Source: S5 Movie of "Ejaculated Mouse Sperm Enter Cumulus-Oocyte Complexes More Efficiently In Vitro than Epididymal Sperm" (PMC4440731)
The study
The authors collect sperm from CD1 mice, either from the cauda epididymis or from the uterus just after mating, incubate them in capacitating medium, and compare their movement and behaviour in vitro.

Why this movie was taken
It records the swimming of epididymal sperm, which have not met accessory gland secretions, 2 h after the start of capacitating incubation (37°C, 5% CO2). It is a single panel of unlabelled live sperm. The methods describe a 10x negative phase contrast objective, 60 frames/s recording, and a chamber about 20 µm deep between agarose-coated slide and coverslip; that these settings apply to this clip is likely but not stated. No clock or scale bar is printed, and the playback speed is not given. Terms: a mouse sperm head has a hook; in pro-hook hyperactivation the large dominant flagellar bend is in the direction of the hook, in anti-hook it is in the opposite direction.

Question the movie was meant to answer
How do epididymal sperm swim at this time, which way do their flagella bend relative to the hook, and does each sperm's pattern stay the same or change?

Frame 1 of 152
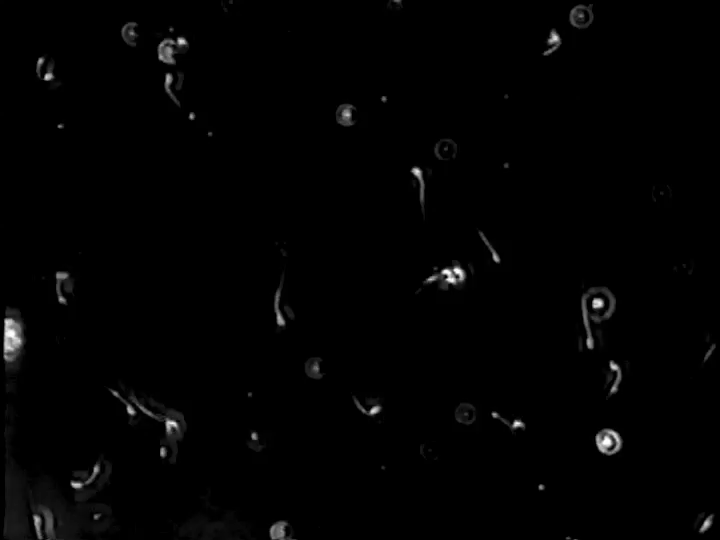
These are mouse sperm from the cauda epididymis, which have never met accessory gland fluids and have had 2 h in capacitating medium. Each has a hooked head and a flagellum whose dynein motors slide microtubule doublets to make bends. Mitochondria pack the midpiece, while glycolysis in the principal piece supplies much of the ATP. During capacitation, bicarbonate raises cAMP and albumin removes cholesterol; rising pH and CatSper-mediated Ca2+ entry can then drive asymmetric, high-amplitude hyperactivated beating. In earlier mouse work, CatSper activation favoured pro-hook bends and Ca2+ release from internal stores favoured anti-hook bends, so the dominant bend may hint at the Ca2+ pathway in use.

The sperm now lie mostly singly, at varied orientations, as a head and the thicker proximal flagellum, probably mainly midpiece; the thin distal flagellum is largely lost in this contrast. In several cells, such as the C-shaped sperm near the ringed sphere, the far-left sperm and one low right of centre, a bright bead sits where the thick part ends. It is probably a retained cytoplasmic droplet, a bulge that migrates along the flagellum from the neck to the annulus in the epididymis (PMC4554921). The proximal flagellum is nearly straight in some cells and strongly curved in others; these could be different beat phases or different beat patterns. One frame cannot show progression or hyperactivation, and most hooks are too small to read, so bend direction must wait. The ringed spheres are probably round cells, droplets or defocused particles.

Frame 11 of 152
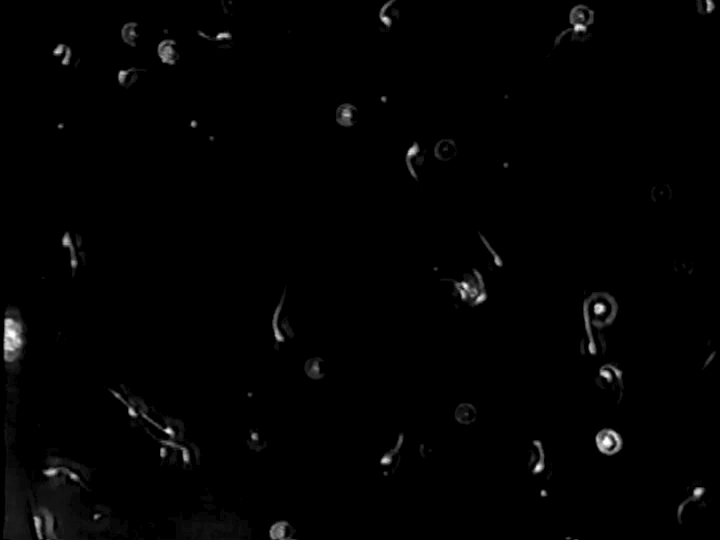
Most of these sperm are actively motile, and their axonemes drive large bends that swing the head sharply from side to side. The two cells low in the centre and to its right reverse their proximal curvature within a few frames yet still move forward head-first, so dynein on opposite sides of the axoneme is alternating effectively. The C-shaped cell below the straight cell's ringed sphere behaves differently: it keeps curving to one side, tightens into a hook-like bend and barely advances. Such asymmetry fits Ca2+-biased, hyperactivated beating, though an impeded or tethered cell could look similar. Progress therefore varies between cells at this time.

The straight cell right of centre and the one touching the ringed sphere keep their shape, so their straightness is not a passing beat phase. They creep along at about the pace of nearby loose particles, so they are probably immotile rather than stuck. The bright body between the straight cell and midfield is a clump of sperm whose several flagella beat out of step, and it shifts by less than half a visible sperm length. In the low-centre cell the head outline narrows to a curved tip in a few frames; its bends go alternately away from and toward that side, so neither anti-hook nor pro-hook dominates there. Other hooks are too small to assign.

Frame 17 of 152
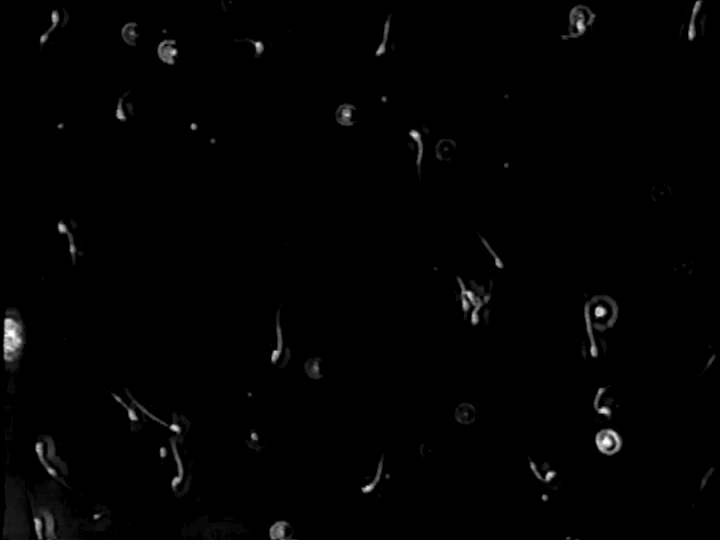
The two low cells that earlier seemed to beat alike now differ. The low-centre sperm reverses its proximal bend repeatedly while its head advances, so opposing sets of dyneins still take turns. Its neighbour to the right, which carries a droplet-like bead, swaps its bend once, passing through a nearly straight shape, then holds a sharp L-shaped bend on the new side for several frames with little progress. My earlier grouping of it with effective alternators was too generous: its beat is uneven, perhaps because Ca2+ delays the switch between dynein sets, though a brief surface contact could also hold the bend.

The C-shaped sperm keeps its curvature on the same side while the whole cell turns about a quarter circle and leaves the straight cell's sphere for the brighter one below. It is therefore not firmly tethered, and one-sided beating that steers it round is now more likely. Its head shows a curved outline in several frames, with the tip on the side opposite the flagellar curve, so this held bend looks anti-hook, though the head is only a few picture elements wide. The clump still pulls against itself and moves about a third of a visible sperm length; the two straight cells remain inactive.

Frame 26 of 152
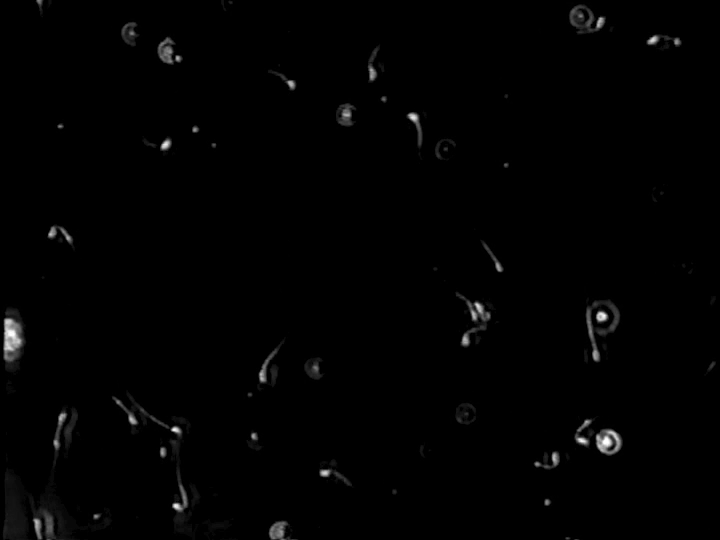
The same medium now contains three distinct beat patterns, and each of the tracked sperm has so far largely kept its own. The low-centre sperm goes on reversing its proximal bend and advances about a body length, so alternating dynein activity still pays off in progress. Its right-hand neighbour stays folded in a U on one side throughout and barely travels. That is longer than a brief surface contact would readily explain, so a sustained, perhaps Ca2+-dependent, bias is more plausible, though sticking remains possible. Its head outline suggests a hook on the outer side of the U, again anti-hook, but less clearly than in the C-shaped cell.

The C-shaped sperm relaxes almost straight, then bends again to the same side as it swims down beside the lower ringed sphere. Its dynein activity is therefore cycling asymmetrically rather than locked, and it has gone on leaving the straight cell's sphere behind. Both one-sided cells carry the droplet-like bead, whereas the alternating low-centre cell does not.

One sperm now pushes its head out of the clump, reversing its bend forcefully while its tail still overlaps the others, so it may be working free. The two straight cells remain inactive.

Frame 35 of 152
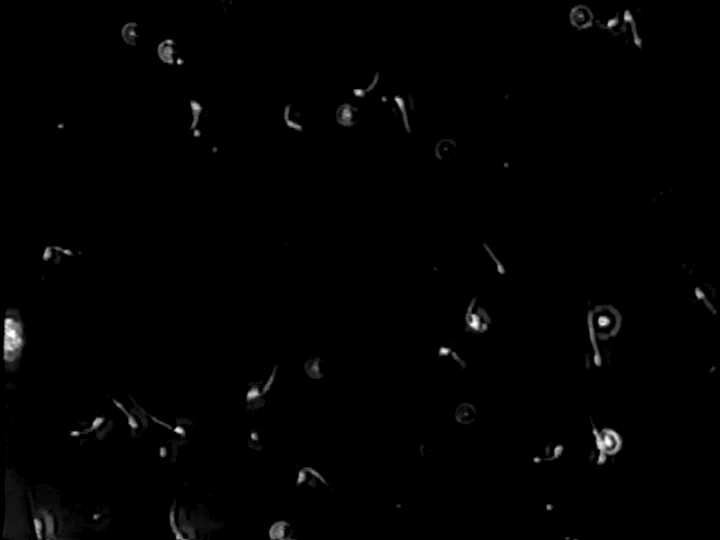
One sperm has broken out of the clump, and it swims clear by bending strongly to both sides in turn, supporting my guess that it was working free. Its head and proximal flagellum still overlap the others at first, then separate and move away from them, with the proximal bend reversing several times. Opposing dynein sets therefore pulled it loose without a sustained one-sided bias. Hyperactivation is likewise enough to release pig sperm from immobilised oviduct glycans (PMC9019019). The sperm left behind still bend, but together they travel only about a third of a visible sperm length, probably because they adhere or are tangled.

The low-centre sperm keeps alternating and advancing. Its neighbour's U opens partly without reversing, while the arched sperm at the far left, which also carries a droplet-like bead, keeps bending to one side and moves little. The C-shaped sperm unfolds gradually against the ringed sphere, without a clear reverse bend, though contact may shape this phase. Most tracked sperm have so far kept their patterns. Hooks are not clear enough in this interval to add to the anti-hook readings.

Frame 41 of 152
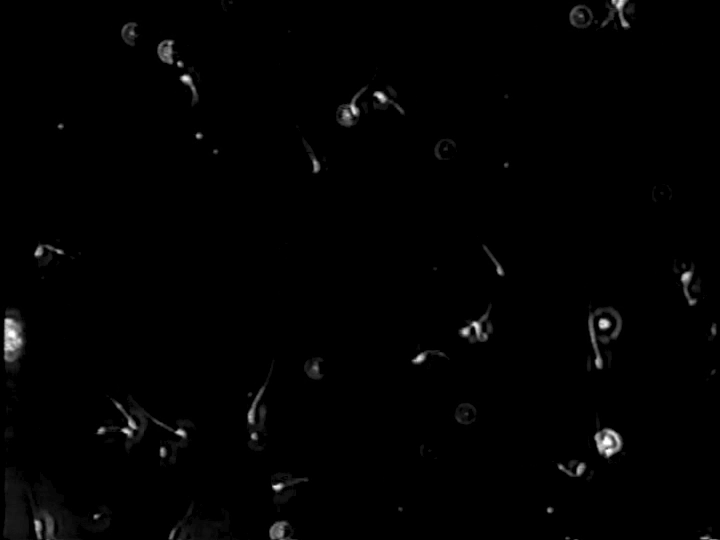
Dynein activity switches sides more often than I had credited. The right-hand neighbour opens its U, straightens, bends briefly the other way and refolds on its original side, while moving on by about a visible sperm length. The far-left sperm also goes from an arch to the opposite curve and back, though it travels little. I therefore correct my earlier reading: neither cell is locked to one side, and the neighbour is not stuck. Its reverse bend is weaker and shorter, so a biased rather than blocked switch fits, possibly set by Ca2+.

The low-centre sperm and the clump's escapee keep alternating and advancing. The sperm left of the upper ringed sphere advances furthest, despite repeated sharp bends mainly to one side, so asymmetry need not stop progress. The C-shaped sperm now overlaps its sphere, hiding its bend. The remaining clump keeps beating as it edges along. Hooks are too blurred here to say which way these bends point.

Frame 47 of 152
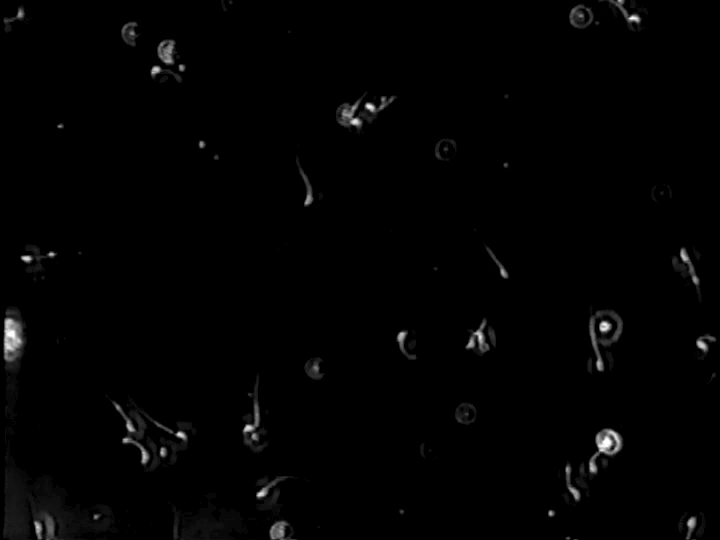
The strongest bias seen so far is weakening. The right-hand neighbour opens its U, straightens, bends modestly to the other side, then returns to its original side as a shallow curve while its head swings round by about a quarter turn and moves on. Its dynein switching therefore varies from beat to beat, and my earlier picture of each cell keeping its own pattern was too rigid. Falling flagellar Ca2+ could relax such a bias, but so could rolling or a change in surface contact.

A head emerges from the far side of the lower ringed sphere, opposite a trailing flagellum, and the sphere stays put. This is probably the C-shaped sperm, so it was passing the sphere rather than stuck to it.

The sperm left of the upper ringed sphere again travels furthest, now bending clearly to both sides, which revises my "mainly to one side". The escapee and low-centre sperm keep alternating; the clump beats while edging further along. Hooks are too blurred here to add to the bend readings.

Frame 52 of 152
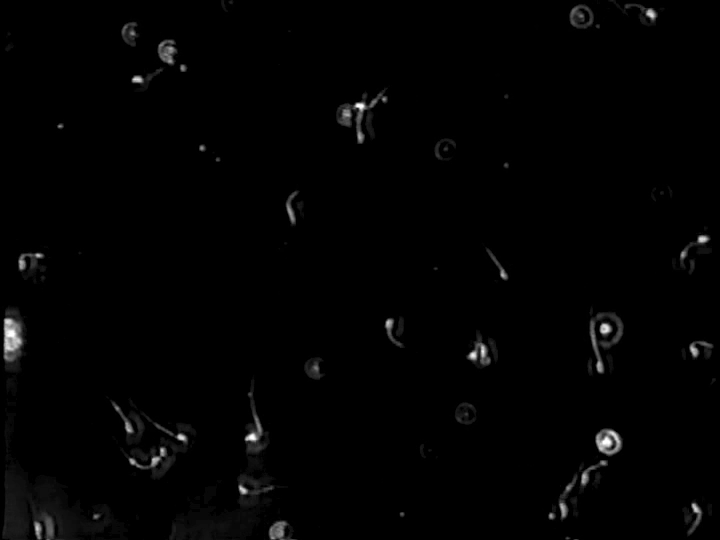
The sperm with the deepest bends are still switching them between sides, and this is most complete in the escapee. Its curve opens, reverses into an arch, straightens and returns to the first side, which is about one full beat cycle, and its head advances only modestly. Both dynein sets are therefore working, but high-amplitude bending spends much of its effort on swinging the head.

The lone sperm between the upper sphere-bound group and midfield turns its head through nearly a quarter circle, then swings it back as its curvature seems to reverse. Its head is bright during the swing and dim afterwards. In other mouse work the head brightens as the cell turns on edge, in completed rolls and abortive ones alike (PMC4354980), so a roll is possible but not proven. Rolling would swap the apparent bend side without any change relative to the hook, so side alone cannot reveal Ca2+ bias.

The probable C-shaped sperm has now pulled clear of the lower ringed sphere, which stays put, confirming that it was passing; its head overlaps the tail of its neighbour. The clump keeps shifting as it beats, and the straight cells stay inactive.

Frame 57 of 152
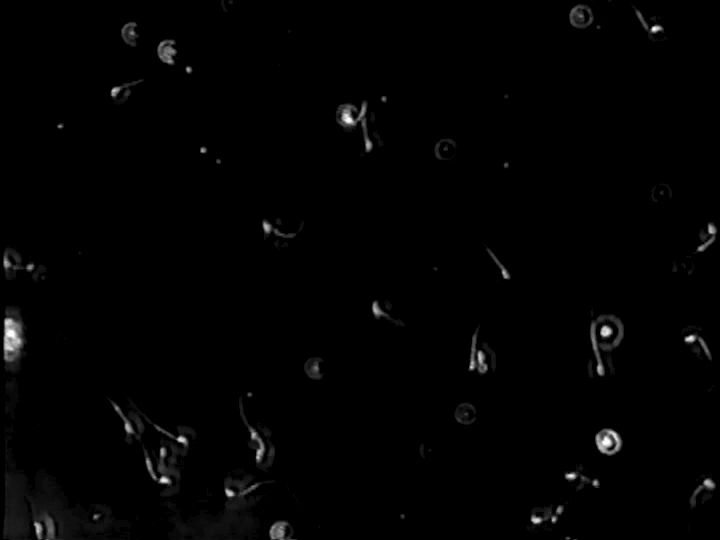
The sperm are beating at different rates in the same medium. The lone sperm between the upper sphere-bound group and midfield repeats the same sequence every third frame: its dim head brightens, swings as the flagellum folds, then dims again, while the cell creeps forward. The head swing I noted earlier is therefore probably part of each beat, as out-of-plane rocking or rolling, rather than a single roll. Only about three frames cover this beat, so brief reverse bends could be missed in it.

The escapee near midfield takes about five frames per cycle. It reverses its bend, deepens it into a tight arch held for about three frames, then opens again. Dynein switching is slow and uneven, as expected in hyperactivation, with Ca2+ a possible cause. As the arch opens, the head shows a tapering tip that seems to curve away from the arch, so this deep bend may be anti-hook.

Below the lower ringed sphere, two overlapping sperm separate as both keep beating. The upper-left sperm still progresses, one clump member straightens without leaving, and the straight cells stay inactive.

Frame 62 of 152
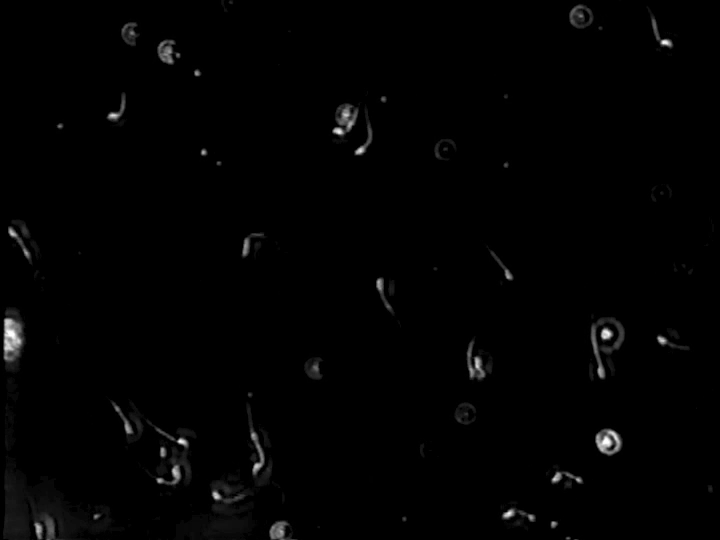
The sperm differ in both beat rate and whether their force is turned into travel. In the remaining clump, one flagellum goes from straight to sharply folded, swings its head outward, curls round its neighbours and nearly straightens again in about five frames. Its dyneins still work, so adhesion or entanglement, rather than motor failure, probably keeps it there.

The escapee is free and takes a similar time, but creeps forward only slightly. The upper-left sperm repeats its shapes every third frame while its head advances, so the faster rhythm is not unique to the lone cell. With so few frames per beat, undersampling could hide or distort bends.

At the far left, a sperm passes from a C into the opposite bend, then straightens as it swings round; its bias is not fixed here. Low on the left, one sperm with a droplet-like bead folds steadily deeper to one side, perhaps with delayed, Ca2+-sensitive switching, while a flatter neighbour reverses its curve. The beads keep turning up on the cells that hold a bend. Hooks are not clear in these folded cells, so their bends cannot be called pro- or anti-hook.

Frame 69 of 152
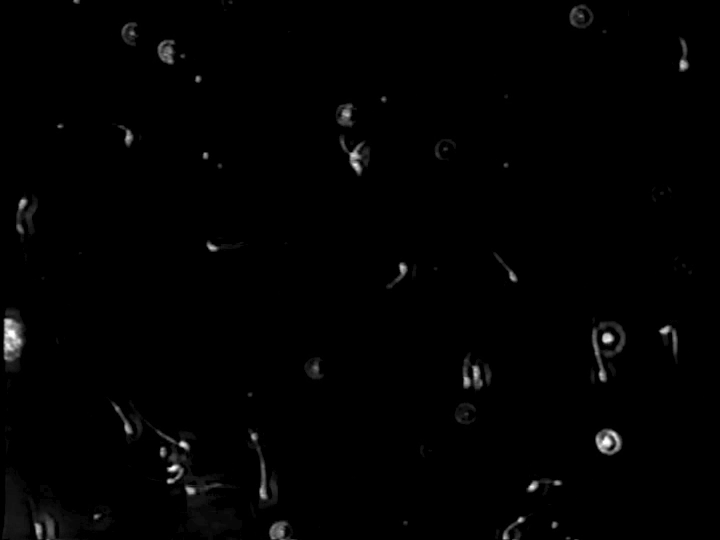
A sperm has pulled clear of the upper ringed sphere, so contact there was temporary. Its flagellum swings the head from one side to straight below the sphere, then draws its visible length away through an S-shaped bend, while the sphere stays put. This cell now overlaps its neighbour, which was already moving off; "sphere-bound" therefore overstated the attachment.

Forward-moving sperm turn wide head swings into travel by alternating dynein sets. The sperm left of midfield sweeps its head through roughly half a circle and back, advancing about a visible sperm length. The sperm near midfield folds first one way and then the other as it moves on. In contrast, the sperm beside the straight cell's sphere opens and refolds to the same side, with no clear reverse bend and little progress; a Ca2+-biased switch is possible.

In the clump, one flagellum again swings out and folds back without freeing itself, which supports adhesion or entanglement. Hooks are not clear enough here to classify these bends.

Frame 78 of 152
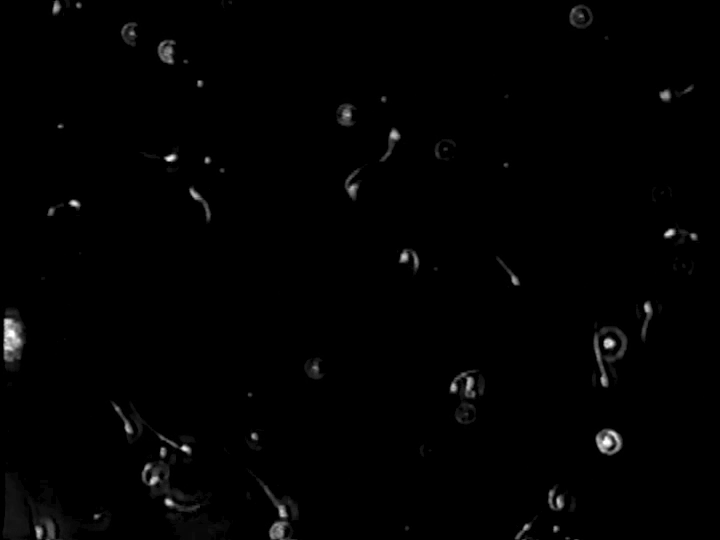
The two overlapping sperm below the upper ringed sphere separate completely, showing that their contact was temporary. One swings its head from pointing away from the sphere to pointing obliquely past it, then trails its flagellum off the neighbour; the other reverses its proximal bend as it leaves the opposite way. Dynein switching in both cells probably helped break the overlap, while uneven bending may have turned the first.

Rhythm still differs between cells. The sperm left of midfield repeats its head swing about every third frame and advances, whereas the one near midfield needs roughly six to refold and gains little ground. The sperm beside the straight cell's sphere now moves on, so its earlier "little progress" was temporary. In the low-left group, one sperm curls almost into a ring and keeps that shape for several frames; delayed, perhaps Ca2+-sensitive, switching fits, but entanglement could also hold it.

The clump has not beaten in place: it has kept moving in small steps and now reaches a faint ringed sphere that stays put. By now it has travelled roughly twice as far as nearby loose particles drift, so its flagella may be adding thrust. Hooks are not clear in these cells.

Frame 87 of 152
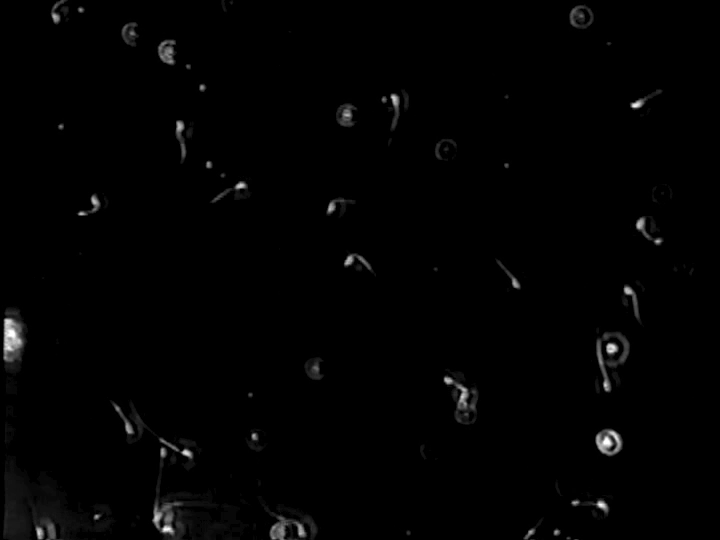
The cell near midfield now turns slow dynein switching into travel, so my "gains little ground" described a phase, not a fixed behaviour. It opens its deep fold, straightens, bends to the other side for about two sampled frames, then folds again on its first side, moving on by more than a visible sperm length. Both dynein sets work in this wide, slow beat, as hyperactivation allows.

The two sperm that separated below the upper ringed sphere keep moving apart. One swings its flagellum to both sides, while the other alternates a deep bend on one side with a shallower reverse bend, perhaps a Ca2+-biased switch. The lower sperm left of midfield veers through about a quarter circle or more as it advances, consistent with uneven bends.

In the low-left group, the near-ring opens into a long, almost straight flagellum, so its curl was reversible. Its rear end may still be held. The clump keeps beating as it slides over the faint ringed sphere, and hooks are not clear in these cells.

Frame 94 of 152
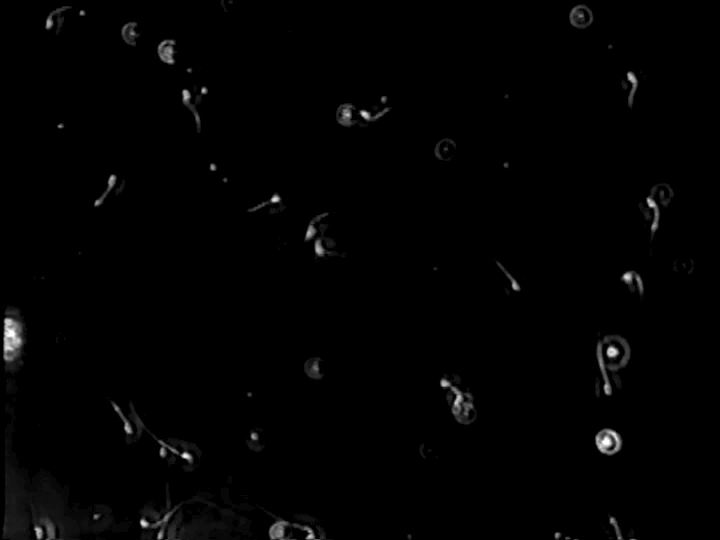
The two sperm near midfield are driving wide beats in which a deep fold alternates with a reverse bend. The upper one deepens its fold, opens into a shallower reverse curve and refolds; the lower reverses, straightens, folds tightly and reverses again after about five frames. Their folds stay out of step even as their paths converge and they come to lie almost side by side, so nearness has not visibly synchronised their dynein switching. Both also fold toward the same apparent side, but without clear hooks this cannot show a shared Ca2+-linked bias.

The sperm beyond the upper ringed sphere travels up to it while swinging its head widely. The lower sperm left of midfield holds its head to one side for several frames, then sweeps it sharply back as it advances, so its head swing is less regular here.

In the low-left group, a flagellum sweeps into long arcs without leaving, supporting a held rear end. The clump again swings a head out without release.

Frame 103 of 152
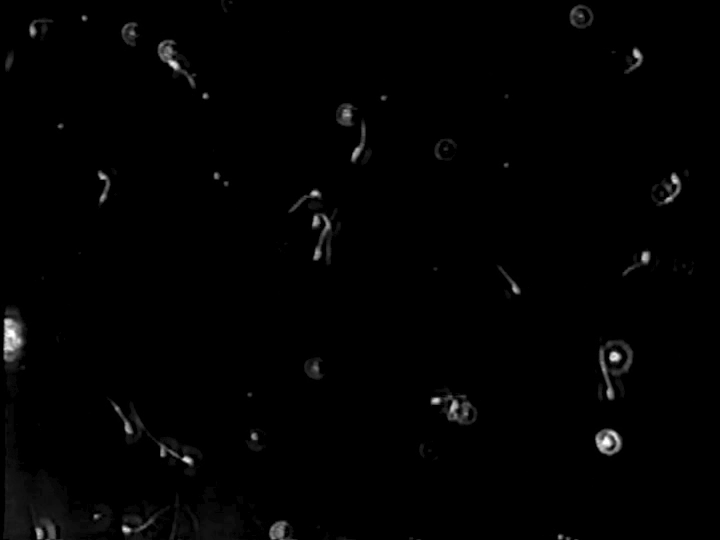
The two sperm near midfield now cross over each other and keep beating throughout, so contact does not stop their dynein switching. They fold side by side, form an X, overlap almost completely, then lie head to tail with one strongly folded and the other nearly straight. They are therefore still out of step even in contact, which strengthens my earlier reading. Whether they stick to each other is not yet clear.

The sperm at the upper ringed sphere shows again that such contact is brief. Its head swings across the sphere and turns roughly a quarter circle, then its flagellum draws clear while the sphere stays put; uneven bends or deflection by the sphere could have steered it. A sperm at the right likewise swims across a ringed sphere while reversing its bend.

The far-left sperm goes from nearly straight to a bend that it holds for about five frames, with little travel. It carries a droplet-like bead, and its head tip seems to curve away from the held bend, which would make it anti-hook. Slow, perhaps Ca2+-sensitive, switching fits, but so does a partly held tail. The clump still beats without releasing a member as it crosses the faint sphere.

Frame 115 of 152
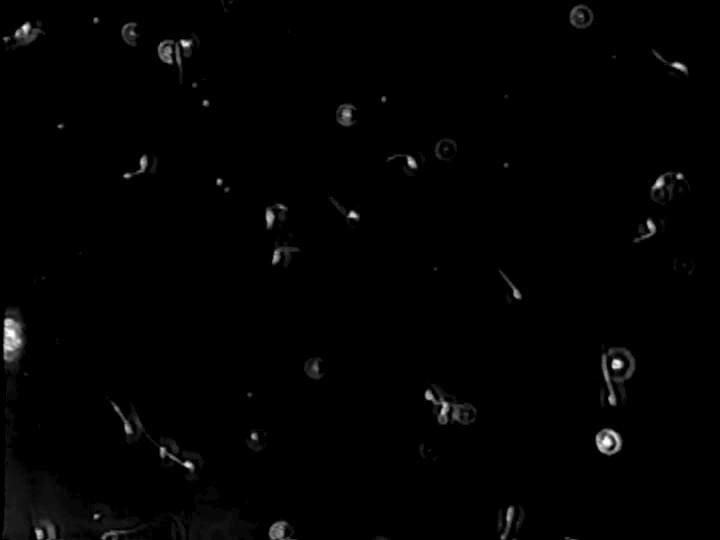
The two sperm that crossed near midfield do not stick firmly together: each keeps bending strongly and their heads move apart, which answers the question left open at the last note. They untangle head first. The flagella fold separately, then open into a V with their rear ends still meeting, and finally fold again well apart. In the V they are near mirror images, but afterwards their shapes are similar, so the out-of-step relation I stressed is not fixed. Independent rhythms drifting past each other would probably explain this better than coupling.

The far-left sperm opens its bend, refolds to the same side without a clear reversal, and advances by about a visible sperm length. That weakens my suggestion of a held tail and leaves uneven, perhaps Ca2+-biased, switching more likely. The sperm that left the upper ringed sphere veers about a quarter circle as it travels. Two sperm in the upper-left corner now meet and overlap. The clump swings without release but turns across the drift and starts to slide off the faint sphere; the straight cells stay inactive.

